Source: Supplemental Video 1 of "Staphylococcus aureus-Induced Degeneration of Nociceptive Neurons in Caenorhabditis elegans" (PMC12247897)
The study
The authors expose C. elegans to the bacterium Staphylococcus aureus or to ordinary E. coli food, then examine ASH, a pair of head sensory neurons that detect noxious stimuli, by calcium imaging, morphology and behaviour.

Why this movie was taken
It is the noninfected control, to be compared with an S. aureus-exposed animal. The worm (strain CX10979, sra-6p::GCaMP3) spent 3 h on E. coli OP50 on TSA plates at 25 °C. It was then held in a microfluidic device with tetramisole and photobleached with blue light until the neuron no longer responded to light. GCaMP3 brightens when calcium rises; the display is false-coloured, with no colour key visible. Labels mark ASH and, at the start, ASI; arrows give anterior, posterior, dorsal and ventral. Single plane, 40x, 10 frames per second, 30 s trial: buffer for 5 s, 1 M glycerol for 10 s, buffer for 15 s. The control buffer contains fluorescein, so background brightness may change with the solution. Scale bar 50 µm. The first frame is dark apart from labels.

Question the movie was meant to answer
How does the ASH calcium signal behave before, during and after glycerol in a noninfected worm?

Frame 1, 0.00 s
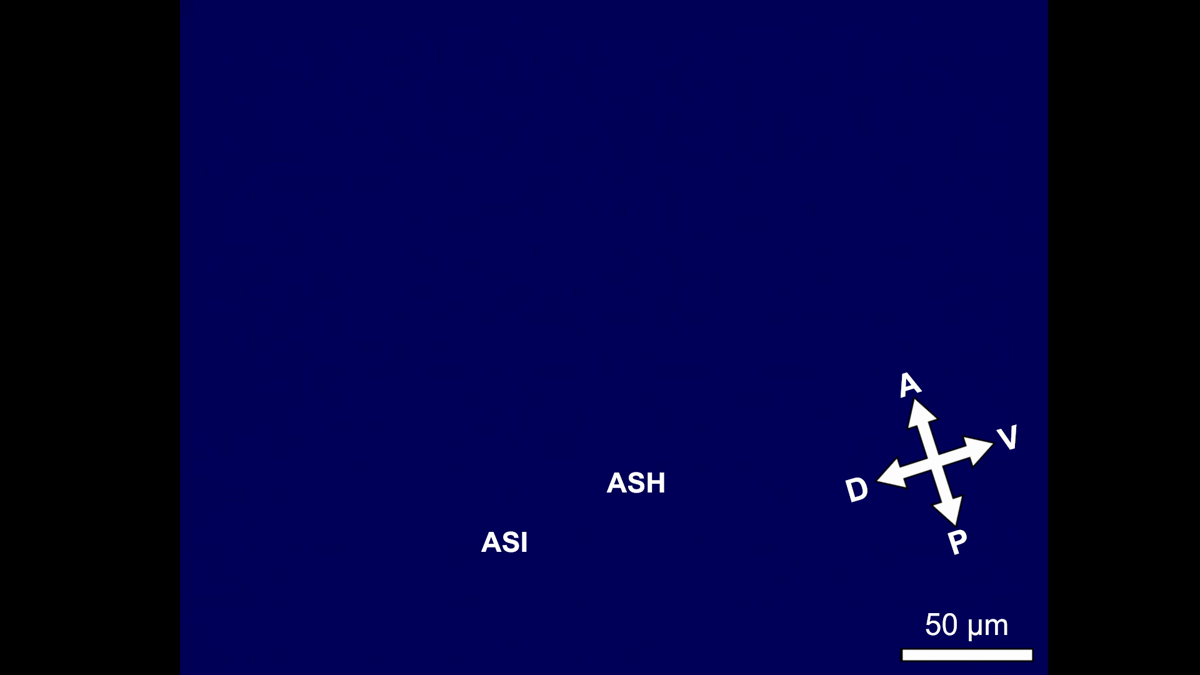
ASH is a paired amphid neuron and the worm's main polymodal nociceptor. Its cell body lies near the nerve ring, and its dendrite runs forward to the nose, where the ciliated ending is exposed to the outside through the amphid pore. Other work shows that high osmolarity acts at this cilium through a pathway requiring the TRPV channel proteins OSM-9 and OCR-2. The resulting depolarisation opens voltage-gated calcium channels, including the L-type channel EGL-19, and calcium rises in the soma. ASH then excites command interneurons, largely through glutamate, and the worm backs away. Here tetramisole holds the body muscles contracted, so the neuron can be read without that escape.

The sra-6 promoter drives GCaMP3 strongly in ASH and usually more weakly in ASI, whose label sits dorsal to that of ASH. The experiment tests whether ASH in an uninfected worm rests quietly in buffer, responds to 1 M glycerol, and recovers or responds again on washout. Photobleaching beforehand limits ASH's own response to blue light.

By the protocol, the nose should now be in buffer, but neither neuron gives any visible signal. Because even resting GCaMP3 and fluorescein are missing, illumination has probably not begun, so this frame cannot show whether ASH is silent.

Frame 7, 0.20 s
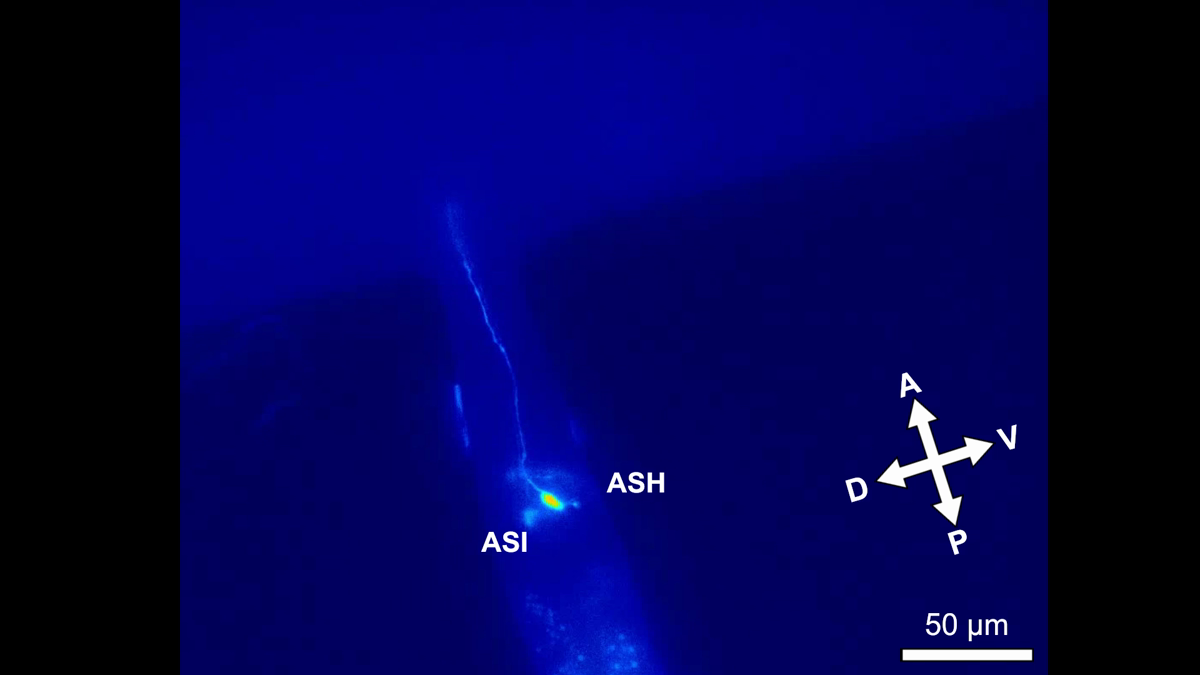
ASH now appears in what is probably its pre-stimulus state, with its nose in buffer. The soma, the dendrite, the dimmer ASI cell and autofluorescent granules further back (probably in the intestine) all appear together within one 0.1 s frame and then hold nearly steady. Calcium entry in one neuron would not light up gut granules and the flow channel too, so this is illumination starting, as suspected earlier, and not a response.

The ASH dendrite can be followed for roughly 120 µm to the nose, blurring over its last stretch, and the nose sits at the opening of the flow channel. The channel's faint glow fits fluorescein-containing buffer, so the sensory cilium is placed to meet the glycerol. A short process leaving the soma ventrally is probably the start of the axon, and the faint band just in front fits the nerve ring.

The soma's strong signal reflects sensor abundance as well as calcium and cell thickness, so it does not show that ASH is active. The following seconds must establish its baseline and whether any blue-light response remains.

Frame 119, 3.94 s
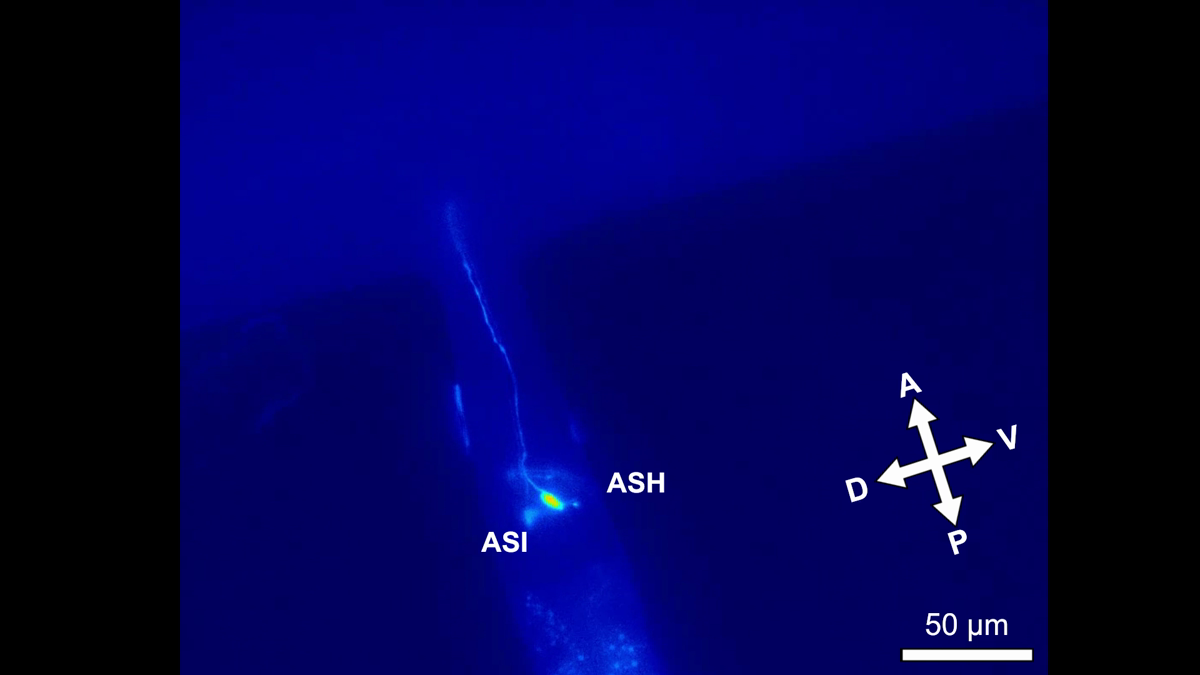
ASH is resting in buffer: over nearly four seconds its soma shows no calcium rise, and the dendrite holds level along its length. The soma instead dims slightly but steadily, by about 1% per second on the display scale, and ASI slips by a similar fraction. Because both sensor-filled cell bodies fall together while the gut granules barely change, residual bleaching of GCaMP3 is likely, although a small light-evoked calcium load relaxing away would look the same.

This stretch tests the photobleaching step. In other work, ASH is among the sensory neurons that contribute to light avoidance depending on the receptor homologue LITE-1 (PMC12135013), so an unadapted neuron might brighten soon after illumination begins. ASH does not, which suggests that its light response is now small or absent, and that flow across the nose is not visibly exciting it either. The head also holds its position, as expected under tetramisole, so the soma should stay in the focal plane.

The channel glow is unchanged, consistent with buffer still at the nose. This is the baseline against which any glycerol response should be judged.

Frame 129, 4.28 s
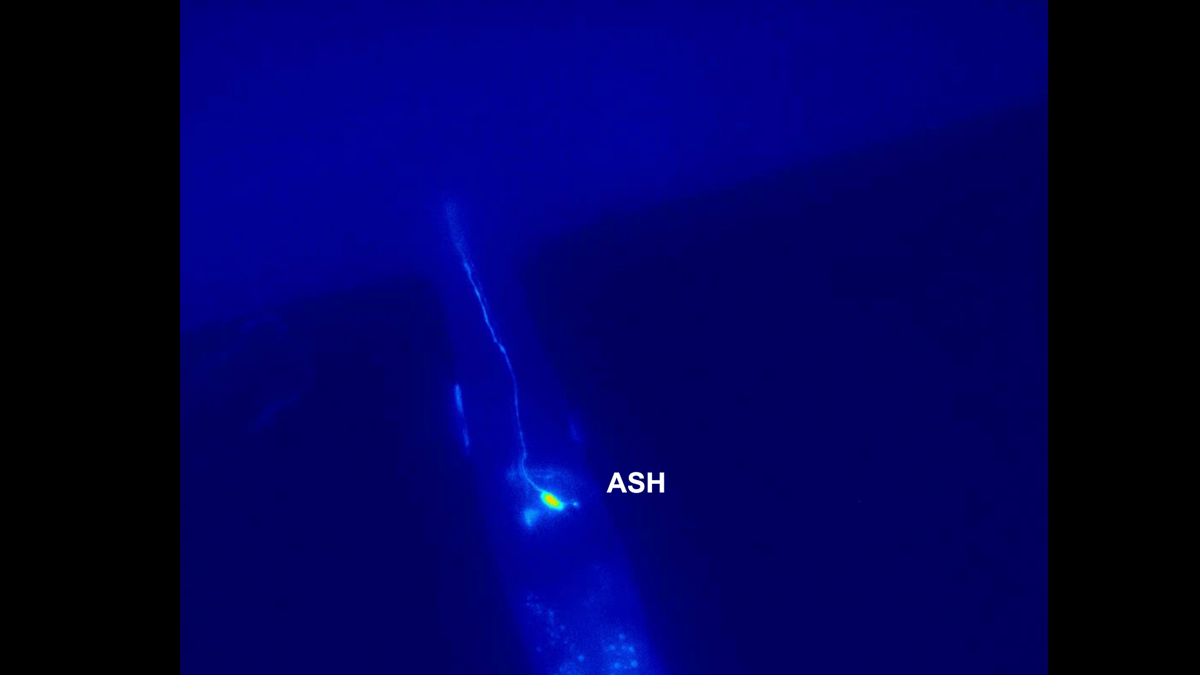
ASH is still at rest in buffer, with no calcium rise beyond flicker in its soma or dendrite over this third of a second. ASI, the gut granules and the glow of the channel at the nose are also steady, so there is no sign that glycerol has arrived; only the on-screen annotations have gone.

The quiet baseline therefore extends to within about 0.7 s of the scheduled switch. Osmosensory transduction at the cilium probably remains largely inactive, leaving too little depolarisation to open enough voltage-gated calcium channels for GCaMP3 to report. Small voltage changes without much calcium entry would go unseen. A clear rise in the soma soon after the switch, without a matching rise in the gut granules, would be hard to blame on illumination or drift.

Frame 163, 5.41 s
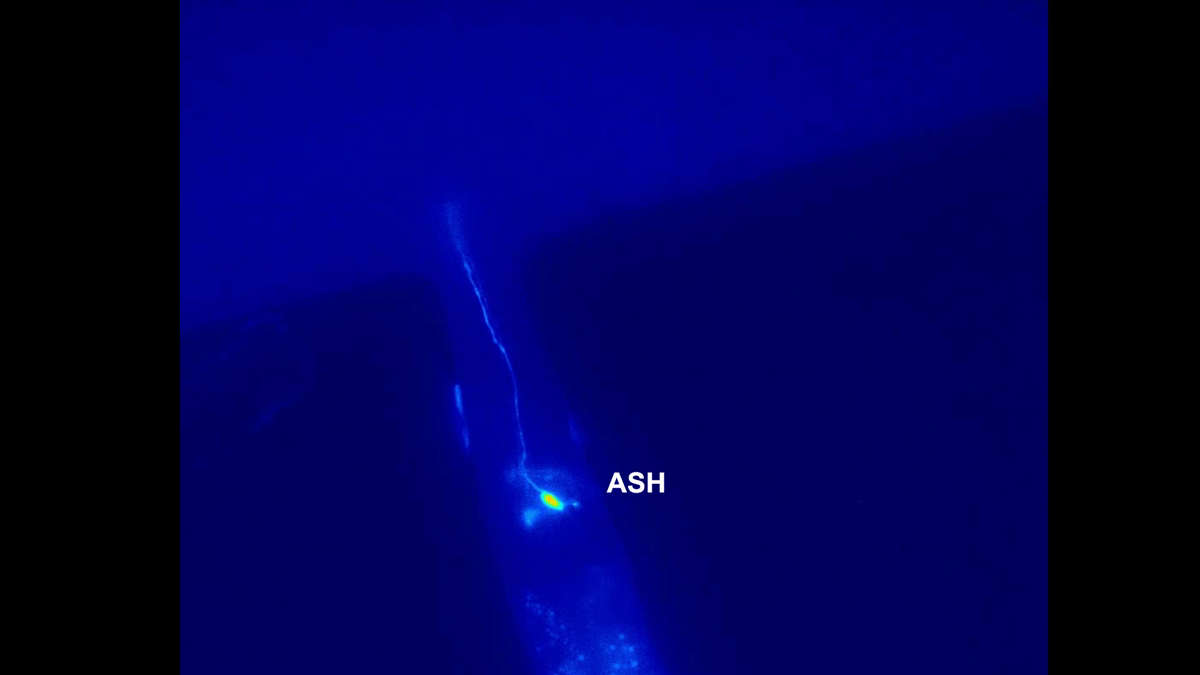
ASH is still at rest 0.4 s past the scheduled switch to glycerol. Its soma shows no calcium rise beyond flicker, the dendrite does not brighten, and ASI and the gut granules stay steady.

This silence probably says more about the fluid than about the neuron. The channel around the nose keeps the glow it had in buffer, and no dimmer or brighter front has crossed it. If only the buffer carries fluorescein, glycerol has probably not yet reached the cilium, because of valve and flow delay or a small offset between movie time and trial time. If both solutions glow alike, the channel cannot mark the arrival. A short lag would then also be expected, since the osmotic stimulus has to open cilium channels, depolarise the cell and let in enough calcium for GCaMP3, a fairly slow sensor, to report. Either way, this is not yet evidence that ASH fails to respond.

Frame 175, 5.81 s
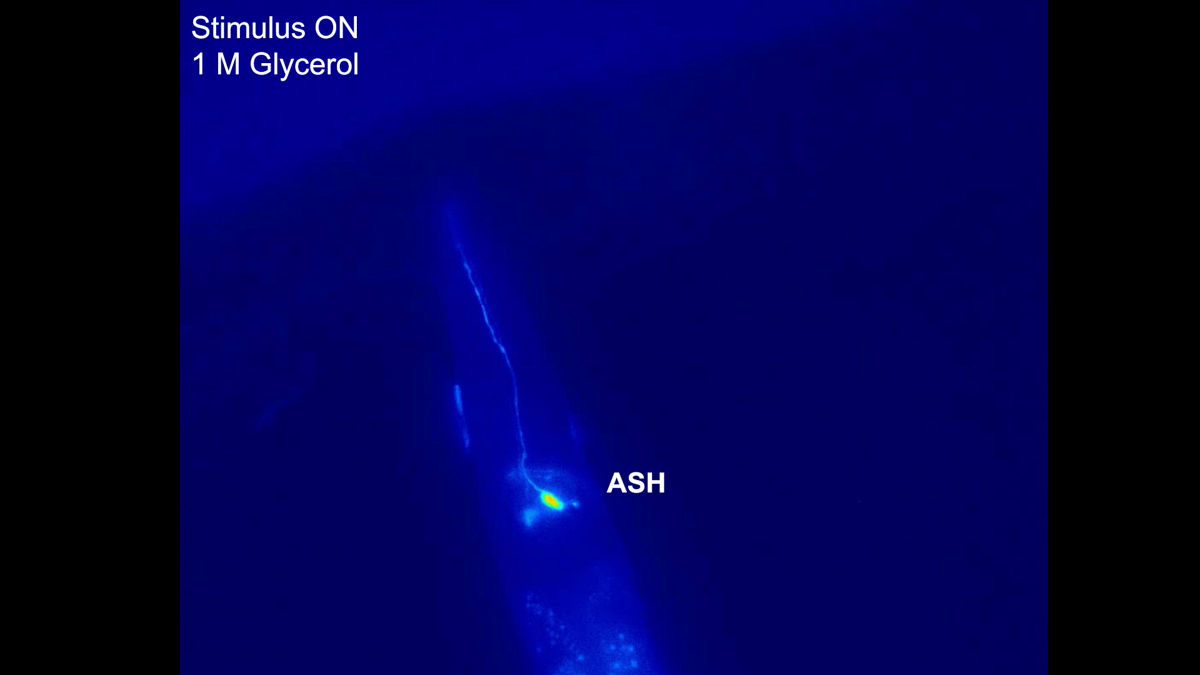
The glycerol has now reached the nose, so ASH's sensory cilium is probably meeting the osmotic stimulus for the first time. A dim stream displaced the glowing buffer from around the nose between about 5.5 and 5.6 s, then held its place, with buffer pushed to the far side of the channel. This supports the delivery-delay reading of ASH's earlier silence and indicates that the glycerol carries little or no fluorescein, so the channel does mark its arrival.

ASH's soma has not yet brightened beyond flicker, about 0.2 s after contact. Glycerol still has to enter the amphid pore, and transduction, depolarisation and calcium entry must then build enough signal for GCaMP3, so this lag is not a failure to respond. The dendrite tip looks fainter, probably because fluorescent buffer no longer surrounds the nose, not because calcium fell: the dendrite further back and ASI are unchanged. Response latency should be counted from this arrival.

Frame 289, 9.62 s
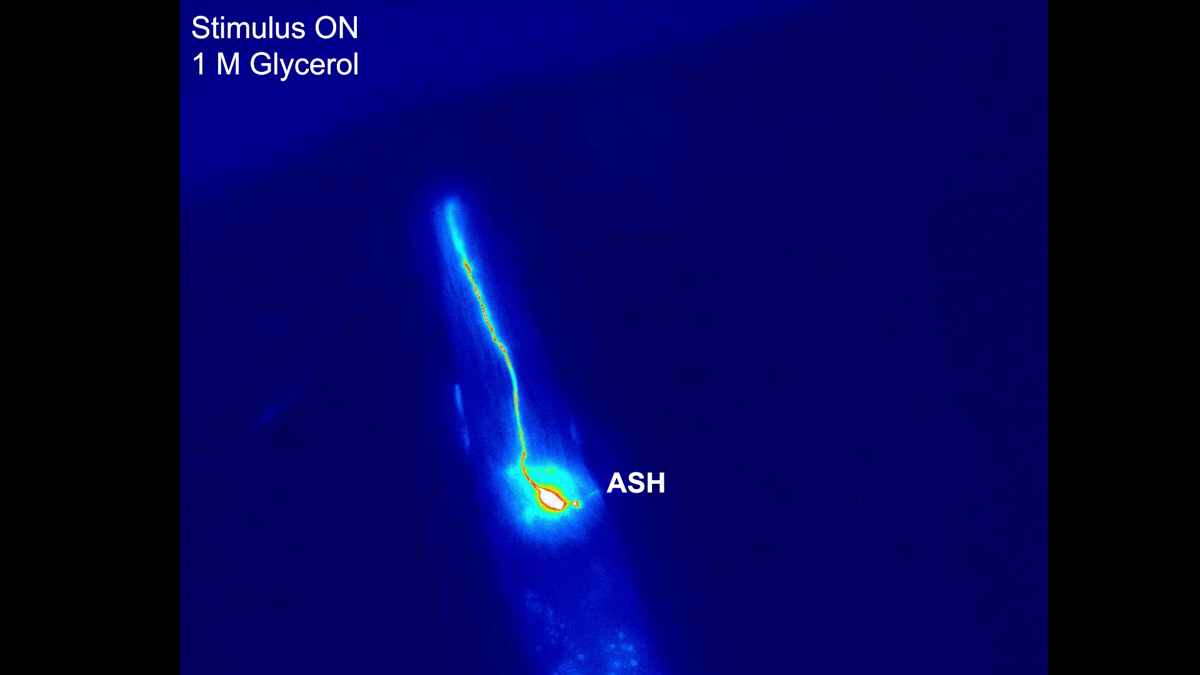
ASH is now responding strongly to glycerol, and calcium rises throughout the cell. The soma begins to brighten by about 5.95 s, only 0.3–0.4 s after glycerol reached the nose, and part of it exceeds the display range from about 7.15 s. The nerve-ring band climbs from the same moment and proportionally fastest, and the ventral process follows within about 0.2 s. This strengthens the identification of that process as the axon and suggests early calcium entry near ASH's synapses.

The dendrite lags: it rises clearly only from about 6.5–6.6 s, climbs steeply until about 9 s and then slows. Calcium therefore does not spread from nose to soma as a wave. Depolarisation from the cilium probably travels electrically down the dendrite and first opens voltage-gated calcium channels in the soma and axon, with the dendritic shaft filling later or showing its calcium less sensitively. The partner ASH may contribute to the nerve-ring signal. The soma's peak can no longer be read.

Gut granules stay steady and the head does not move, arguing against illumination or drift. Glare, perhaps with light from the out-of-focus partner ASH, hides ASI.

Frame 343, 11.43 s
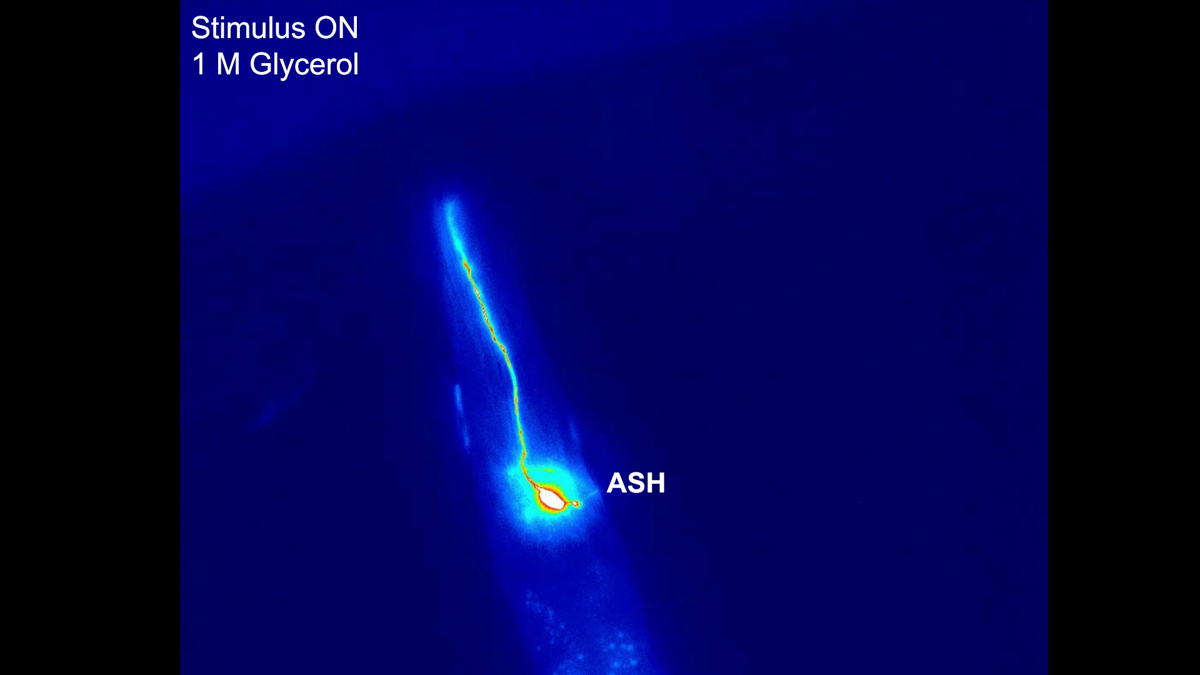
ASH is holding its calcium high while glycerol stays at the nose: after the earlier climb, the dendrite has reached a plateau. Its signal changes little over these 1.8 s, with any fading no larger than flicker, so there is no clear adaptation yet. The cell body has not levelled off as early: the soma's clipped core still widens by about a tenth until roughly 11.3 s and the glow around it strengthens slightly, so somatic calcium is probably still creeping up. The soma is beyond the display range, so the size of that rise cannot be read.

Because most of the dendrite remains within range, display clipping alone cannot explain its plateau. Calcium entry there is probably now roughly balanced by pumping and buffering, with continued transduction at the cilium keeping the cell depolarised. The larger soma, with less membrane per volume, may take longer to fill. GCaMP3 nearing saturation, or its slow decay, could also flatten the trace.

The undisturbed dim stream at the nose shows that the stimulus is still present, about 6 s after arrival. The steady gut granules and still head again argue against illumination or drift.

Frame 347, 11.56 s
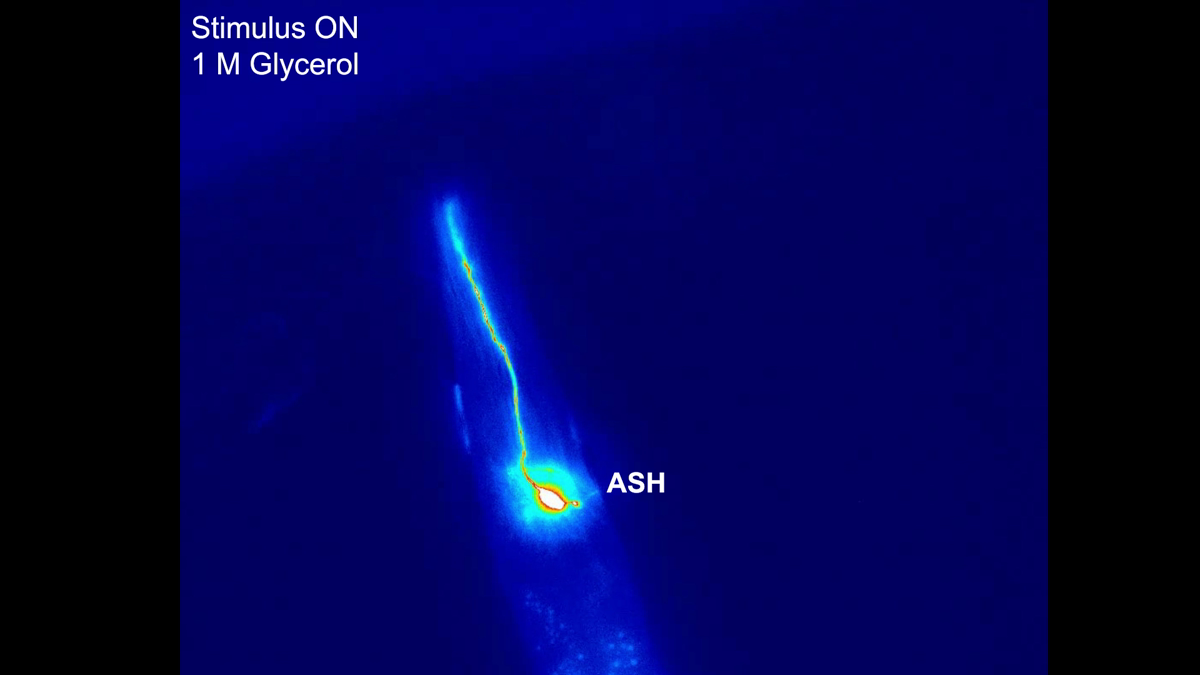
ASH shows no visible change over this 0.13 s, little more than one camera frame: calcium stays high in the dendrite and at the start of the axon while glycerol remains at the nose. Small differences along the anterior dendrite are no larger than flicker, so the possible slight fading noted earlier gains no support here. The soma is still beyond the display range.

So short a stretch is a weak test of the plateau. GCaMP3 typically takes several hundred milliseconds to dim after calcium falls, so even a sudden drop in calcium entry might barely show yet. Sustained osmosensory drive from the cilium remains the likeliest reason the signal persists about 6 s after glycerol arrived. A firmer test of whether ASH adapts will come from the remaining few seconds before the scheduled washout.

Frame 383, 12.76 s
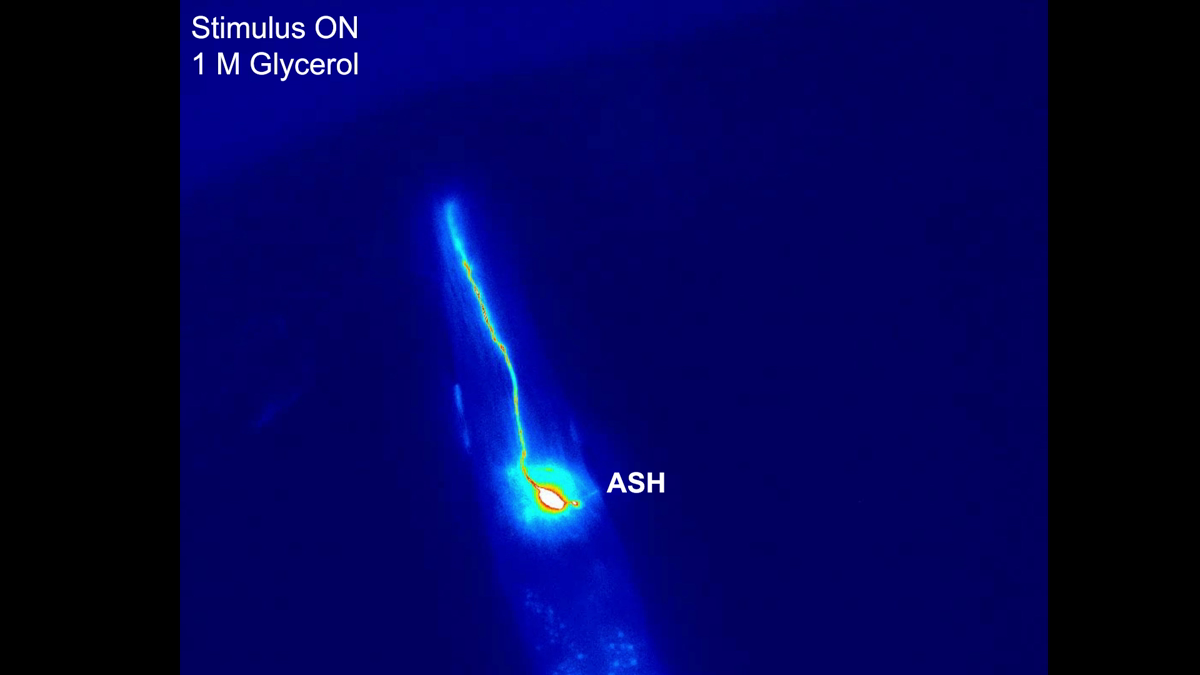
ASH is still holding its calcium high, about 7 s after glycerol reached the nose, but it has begun a slow sag. The dendrite, including its anterior stretch and tip, dims slightly without an abrupt drop, the nerve-ring band loses about 5% of its displayed signal, and the soma's clipped core stops widening and shrinks a little. All remain far above their resting signal. The soma is beyond the display range, so only the direction of its change can be inferred.

This stretch is long enough for GCaMP3 to have begun reporting a sudden stop in calcium entry, so the persistence argues for continued entry rather than slow sensor decay alone. The stimulus stream at the nose is undisturbed, and osmosensory channels in the cilium are probably still keeping ASH depolarised. Mild adaptation of transduction, partial inactivation of calcium channels or slow bleaching of bright, calcium-bound sensor could each cause the sag. The gut granules do not dim with it, so weaker illumination is unlikely. Strong adaptation in the dendrite is unlikely so far.

